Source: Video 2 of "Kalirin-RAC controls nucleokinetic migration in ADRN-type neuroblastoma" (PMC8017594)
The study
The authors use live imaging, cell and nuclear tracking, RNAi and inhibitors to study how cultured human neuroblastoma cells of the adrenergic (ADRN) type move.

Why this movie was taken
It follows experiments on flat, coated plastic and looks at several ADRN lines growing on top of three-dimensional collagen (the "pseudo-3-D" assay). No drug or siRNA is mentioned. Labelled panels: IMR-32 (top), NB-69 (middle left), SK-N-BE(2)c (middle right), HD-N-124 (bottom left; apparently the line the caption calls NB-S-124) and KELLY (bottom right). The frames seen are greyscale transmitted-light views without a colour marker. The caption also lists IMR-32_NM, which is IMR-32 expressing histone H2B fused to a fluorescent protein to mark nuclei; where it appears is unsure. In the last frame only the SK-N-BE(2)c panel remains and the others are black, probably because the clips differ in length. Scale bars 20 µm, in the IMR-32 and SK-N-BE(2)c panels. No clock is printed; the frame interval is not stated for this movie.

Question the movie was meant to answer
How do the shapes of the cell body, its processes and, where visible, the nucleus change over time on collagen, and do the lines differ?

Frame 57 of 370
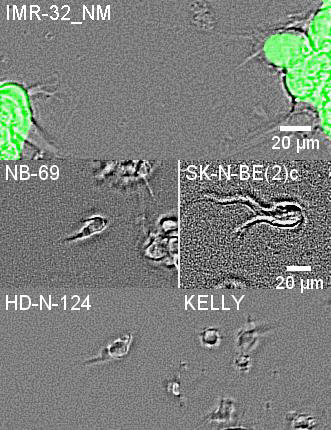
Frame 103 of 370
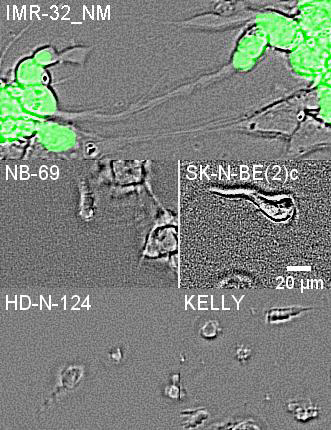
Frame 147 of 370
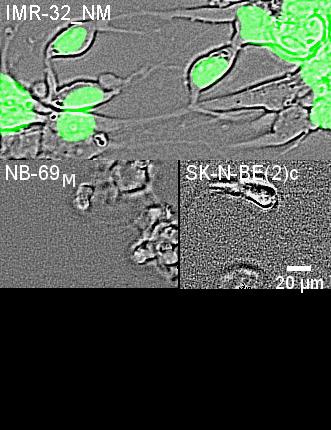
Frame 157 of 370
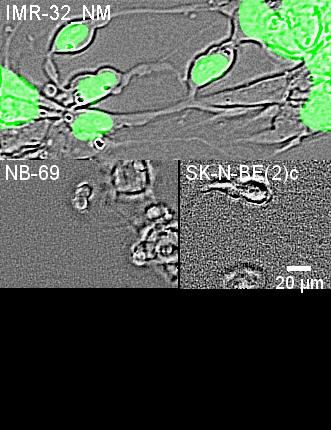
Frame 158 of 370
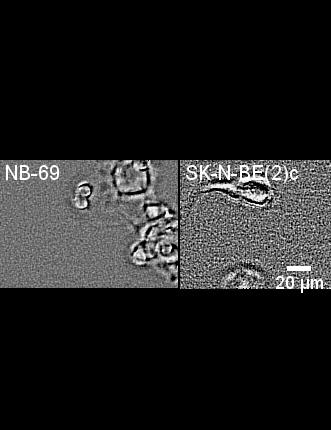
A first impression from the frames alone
Nuclei enter the process, slip back and try again before passing. The H2B signal forms a small lobe in the process, withdraws as the rear lobe refills, re-enters and then passes as an hourglass (upper left cell, about 103–125). A second cell repeats the entry and withdrawal late (about 150–157). Stepwise nuclear movement is established for migrating neurons, but repeated reversal on top of collagen, without an obvious pore, suggests that the cell's own neck is the barrier. Inference: fluctuating actomyosin or motor force works against elastic nuclear recoil, perhaps until a threshold is crossed.

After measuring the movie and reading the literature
Tumour nuclei slip back while squeezing forward
In two of three neuroblastoma cells that could be followed leaving clumps on collagen, the nucleus pushed a lobe into the narrow leading process and pulled it almost fully back before pushing in again; only one of these two was seen to pass that neck before the clip ended.

A migrating neuron-like cell must bring its nucleus into a thin leading process. In the IMR-32_NM panel I could follow three cells leaving the two aggregates. In two of them the nucleus enters the process, withdraws almost completely and enters again; one of those two is seen to pass. The third enters as a taper without a full withdrawal.

What cannot be tested here comes first. There is no myosin, motor or lamina readout, one optical plane and a saturated nuclear signal, so the cause is open. The proposed threshold fails in its simple form: in the first cell an entry holding 35% of the nuclear area was withdrawn, whereas entries of 25-28% led on to passage.

What is seen is solid. In the upper left cell the front lobe measures 116 px at frame 104, 0 at 105, 238 at 110, 9 at 111, then 74, 170, 232 and, unevenly, 624. When the front falls from 238 to 9 the rear rises from 446 to 746, with the total up by 10%. The second cell shows 47 px lost by 152 and 214 px reduced to 22 at 155, with the rear rising from 605 to 750; here the total is unstable because two nuclei touch. Duplicated or shuffled frames and focus do not explain this. Drift does correlate with the second cell's steps, but is several times smaller, and the withdrawal remains without correction. The right-hand cell also sets back at 104-105, although overall the two are not in step.

A waist in the phase outline makes a cell-made barrier plausible. Rear contraction with elastic recoil and opposing microtubule motors fit about equally. One ROCK-inhibited cell left with a smooth nucleus, but Fig 4G shows a nucleus moving back and forth under the same inhibitor, so reversal may not need ROCK.

The authors mention nuclear deformations in this movie, show the field in Fig 1H, and plot fluctuating nucleus-to-centre distances, but do not describe withdrawal at a neck. The other collagen panels are too coarse. The nearest work, PMC11310688, reports that granule neurons leaving aggregates move their nuclei forward with frequent backward steps; failed nuclear entry is known at engineered channels (PMC11338266). This is a measured new case of a known kind, resting on two cells.

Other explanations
1. Pulsed rear actomyosin contraction with elastic recoil (about 0.4 as main drive, untested). For: rear cytoplasm opens behind the nucleus at 104, 107, 110 and less at 105, 111; 1 ROCK-inhibited cell has no hourglass. Against: no myosin signal; Fig 4G shows a ROCK-inhibited nucleus moving forward and back, so reversal itself need not require ROCK.
2. Opposing microtubule motors (about 0.35, untested). For: suggested for granule neurons and compatible with Fig 4G. Against: nothing here separates it from rival 1.
3. Out-of-plane turning of the nub (about 0.1). Against: rear gains what the front loses in cell 1, sharpness unrelated. Not excluded for cell 2, whose total area is unstable.
4. Jitter or shuffled frames (below 0.05). Against: checks. For: 2-4 px shifts coincide with some reversals; the right cell also sets back at 104-105.
5. A second nucleus in the mask (0.05-0.1 before 106, low after). Against: from 107 the mask is essentially one component.

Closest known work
NEAREST: PMC11310688 (opened), mouse cerebellar granule neurons: in reaggregate culture each extends a process out of the aggregate and delivers the nucleus forward with frequent backward steps; tug-of-war of dynein and kinesin-1 suggested. Same: exit from aggregate, reversals. Differs: normal neurons; no hourglass area exchange in the passages I read. Left as new: near-complete lobe withdrawal at a neck in 2 neuroblastoma cells.
PMC11338266 (opened): MDA-MB-231 in hydrogel channels, unsuccessful nuclear translocation attempts frequent in the narrowest. Differs: engineered constriction.
PMC6627020 (opened): HT1080 nuclear prolapse and forward recoil after pores. Differs: external pores, recoil forward.
PMC3972233 (abstract only): oscillating nuclei in glioma cells on fibronectin patterns; no neck.

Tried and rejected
Threshold or monotonic build-up: rejected in its simple form. Shuffled frames: 105 looked an outlier before alignment, not after. Focus and drift: checks. Field-wide jolt: not in step overall, though one shared setback. Lower left nucleus as area control: grows as it enters the mask window, so only its solidity 0.94-0.98 was usable. V1 solidity: touching nuclei, uninformative; V6 tip track after about frame 131 broken by other objects. Checks failed because the movies were not yet open.

